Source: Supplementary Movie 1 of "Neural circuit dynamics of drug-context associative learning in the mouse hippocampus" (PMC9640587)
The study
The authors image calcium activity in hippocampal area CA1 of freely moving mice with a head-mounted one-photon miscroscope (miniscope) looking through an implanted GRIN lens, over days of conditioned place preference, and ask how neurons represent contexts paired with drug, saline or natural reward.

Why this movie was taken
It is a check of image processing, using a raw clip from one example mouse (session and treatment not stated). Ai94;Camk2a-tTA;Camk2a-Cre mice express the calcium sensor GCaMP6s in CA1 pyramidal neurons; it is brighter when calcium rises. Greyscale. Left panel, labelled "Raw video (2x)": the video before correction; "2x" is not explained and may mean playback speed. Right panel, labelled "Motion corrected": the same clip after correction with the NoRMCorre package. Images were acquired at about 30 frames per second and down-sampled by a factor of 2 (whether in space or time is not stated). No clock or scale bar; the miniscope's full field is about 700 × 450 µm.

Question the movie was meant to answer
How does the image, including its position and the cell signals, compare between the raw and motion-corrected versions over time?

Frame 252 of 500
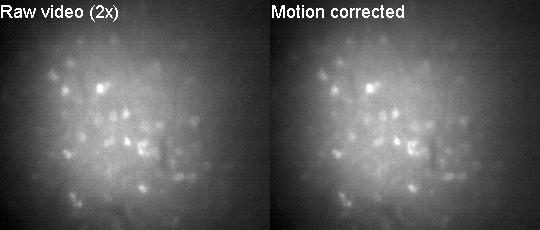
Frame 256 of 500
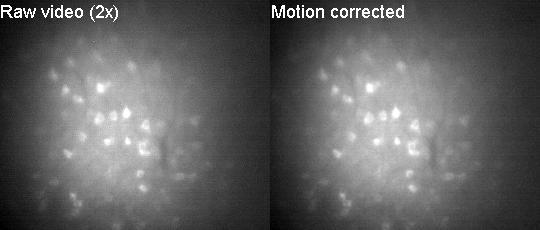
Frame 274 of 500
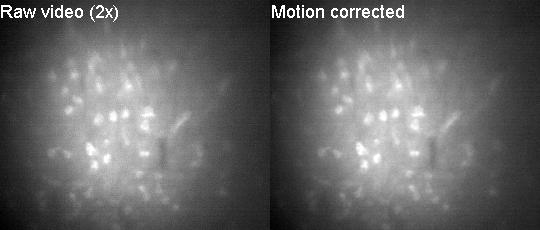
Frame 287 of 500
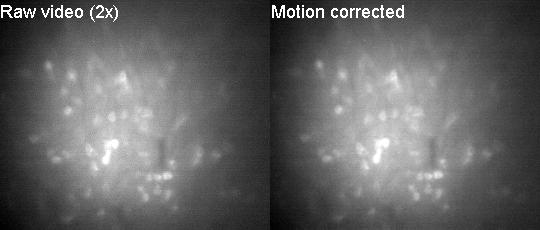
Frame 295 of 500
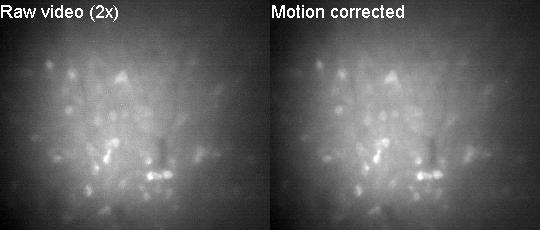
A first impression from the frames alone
Two population episodes about 200 frames apart seem to recruit many of the same CA1 cells in a similar order. Seen in the sampled frames, with sites matched by position in the fixed corrected crop. In the first episode (229-274), the upper member of the upper-edge pair, the central site and the soma beyond the vessel tip are lit at 229-243. A far-side soma opposite the vessel appears at 243, the teardrop and middle row cells at 252, the outer row cell and a soma beside the lower vessel clearly by 256, and the vessel-side bar and the strand by 271. In the second (428-500), the same upper-edge, central and beyond-tip sites are lit at 428, with the teardrop cell. The far-side soma and middle row cell follow at 442, the lower-vessel soma and bar at 471, and the outer row cell and strand at 485. Both episodes are followed by recruitment at the vessel's lower tip (about 275-290 and 494-500). The notes record individual refirings but not a shared order. Inference: the mouse may have repeated a trajectory through the same place fields, or CA1 may have generated a recurring sequence internally. Cautions: the match was found by looking back at sampled frames, the time stretch is uneven, and around 341-371 the strand lights before the beyond-tip cell, which breaks the order.

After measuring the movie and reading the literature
Some memory-area cells refire in rough order
In one short brain-imaging clip from a mouse, 33 of 227 measured hippocampal sites lit up in two episodes about 200 frames apart in a roughly similar order; the mouse may have passed the same places again, but its position was not available to check.

The test this claim most needs, comparing the cells with where the mouse was, cannot be run: the clip has no position, speed or clock. The one replication that could be tried failed. Movie 3 shows what appears to be the same field in four sessions; other states of this clip reappear in three of them, but this core exceeds chance in none.

A mouse running through a place it has visited before should switch on the same hippocampal place cells, in the same order if it runs the same way. The first reader suspected such a repeat from still frames. I rebuilt cell signals from the corrected panel to see whether it is there.

Its core is. In the reader's own windows, 33 of 227 sites are recruited both times against 22 expected, and their onset order agrees (rho 0.50, p 0.0016). Searching the whole clip, the best forward match falls on the same stretch, 241-305 against 426-490, and beats all 826 shuffles in which each cell was shifted independently. The order also appears in the uncorrected panel with a simpler measure. Footprints match at 25 of the 33 sites; the other 8 could be neighbours.

The claim must be trimmed. The beginning (229 and 428) and the end (287 and 500) show no population match. The bar and upper strand do not return; what lights at 485 is a nearby spot. The order is coarse. The first episode maps onto two steps of the second; inside each step alone the order is not significant (p 0.14, 0.15), and only pooled does it reach p 0.014. Moving onsets by 20 frames does not clearly hurt it, and two halves of the field do not reach significance alone. 'Two groups in the same order, perhaps with finer structure' is what the data support.

The likeliest cause is that the mouse re-entered part of an earlier route; this is inference. An opposite-order match (23 sites, rho -0.71) would fit turning round, but it depends on the window and its overlap is near chance. An internal sequence is not excluded.

The source paper shows place cells, position decoding and co-active groups that map to zones of the box; I did not find firing order plotted in what I opened, and Figs 2, 3 and 6 were not viewed. Recurring, stereotyped CA1 population sequences that track position are already reported with head-mounted microscopes (PMC6802184). What remains new is one unexplained instance. Aligning the full session with tracked position would settle it.

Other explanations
Two co-active groups that fired A then B twice, without a finer sequence (about 17%; compatible with place coding). For: two-step ridge with slope interval touching zero, survival under 20-frame jitter, non-significant order inside each step alone. Against: pooled within-step order p 0.014.
Internally generated recurring sequence (about 4%). For: not excluded without behaviour. Against, weakly: stretched, incomplete, and an opposite-order match exists.
Chance or looking back at frames (about 3%). Against: whole-clip search beats all 826 circular shifts, a null that does not preserve co-active groups; the population-similarity maximum did not exceed its own, badly suited, null (0.57 vs median 0.85).
Motion, focus, display or neighbour confusion (about 1% for the core). Against: uncorrected panel gives the same result, sub-pixel residual motion, 25 of 33 matching footprints. Neighbour confusion does apply to the bar, and may apply to the other 8 sites.

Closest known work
Nearest: PMC6802184 (Nat Commun 2019), opened in part, a check: miniscope imaging of mouse CA1; recurring transitions between population states with stereotyped order inside running segments, found without behaviour and tracking position. Same: recurring ordered CA1 states. Differs: linear track, many traversals, measured position; here one partial repeat without position. Left as new: only this one instance, no new principle.
PMC6224194 (eLife 2018), opening read, a check: states as background that any trajectory gives a repeatable sequence of place-cell activations. Differs: a model.
PMC10842170 (Cell Rep 2023), opened in part, a check: recurring CA1 coactivity on a manifold. Differs: no single ordered repeat.
PMC9640587 (source), opened: co-active groups mapped to places; no order found.
PMC4622933 (internally recurring hippocampal sequences, Villette 2015; seen in a check's reference list) could not be opened.

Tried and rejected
1. Matching the reader's whole span: ends have near-zero population similarity. 2. Cell-by-cell order: 10-20 frame jitter does not significantly reduce it. 3. Population-similarity maximum at lag >=60 against circular shifts: null median 0.85 exceeds the data (0.57); it does not support the claim, and is a poor null because single shifted cells with brief large peaks or broken slow activity can inflate it (reason inferred). 4. Replicating the core in Movie 3: below chance threshold in 4 of 4 sessions. 5. Fixed forward-only sequence: opposite-order match at 231-285 vs 320-370, window-dependent. 6. Other repeats: 1-80 vs 360-440, rho 0.27, p 0.09; 225-290 vs 340-420, rho -0.36 with no excess overlap; 181-245 vs 386-450, rho 0.76, 16 shared vs 12.4 expected, partly the same core.

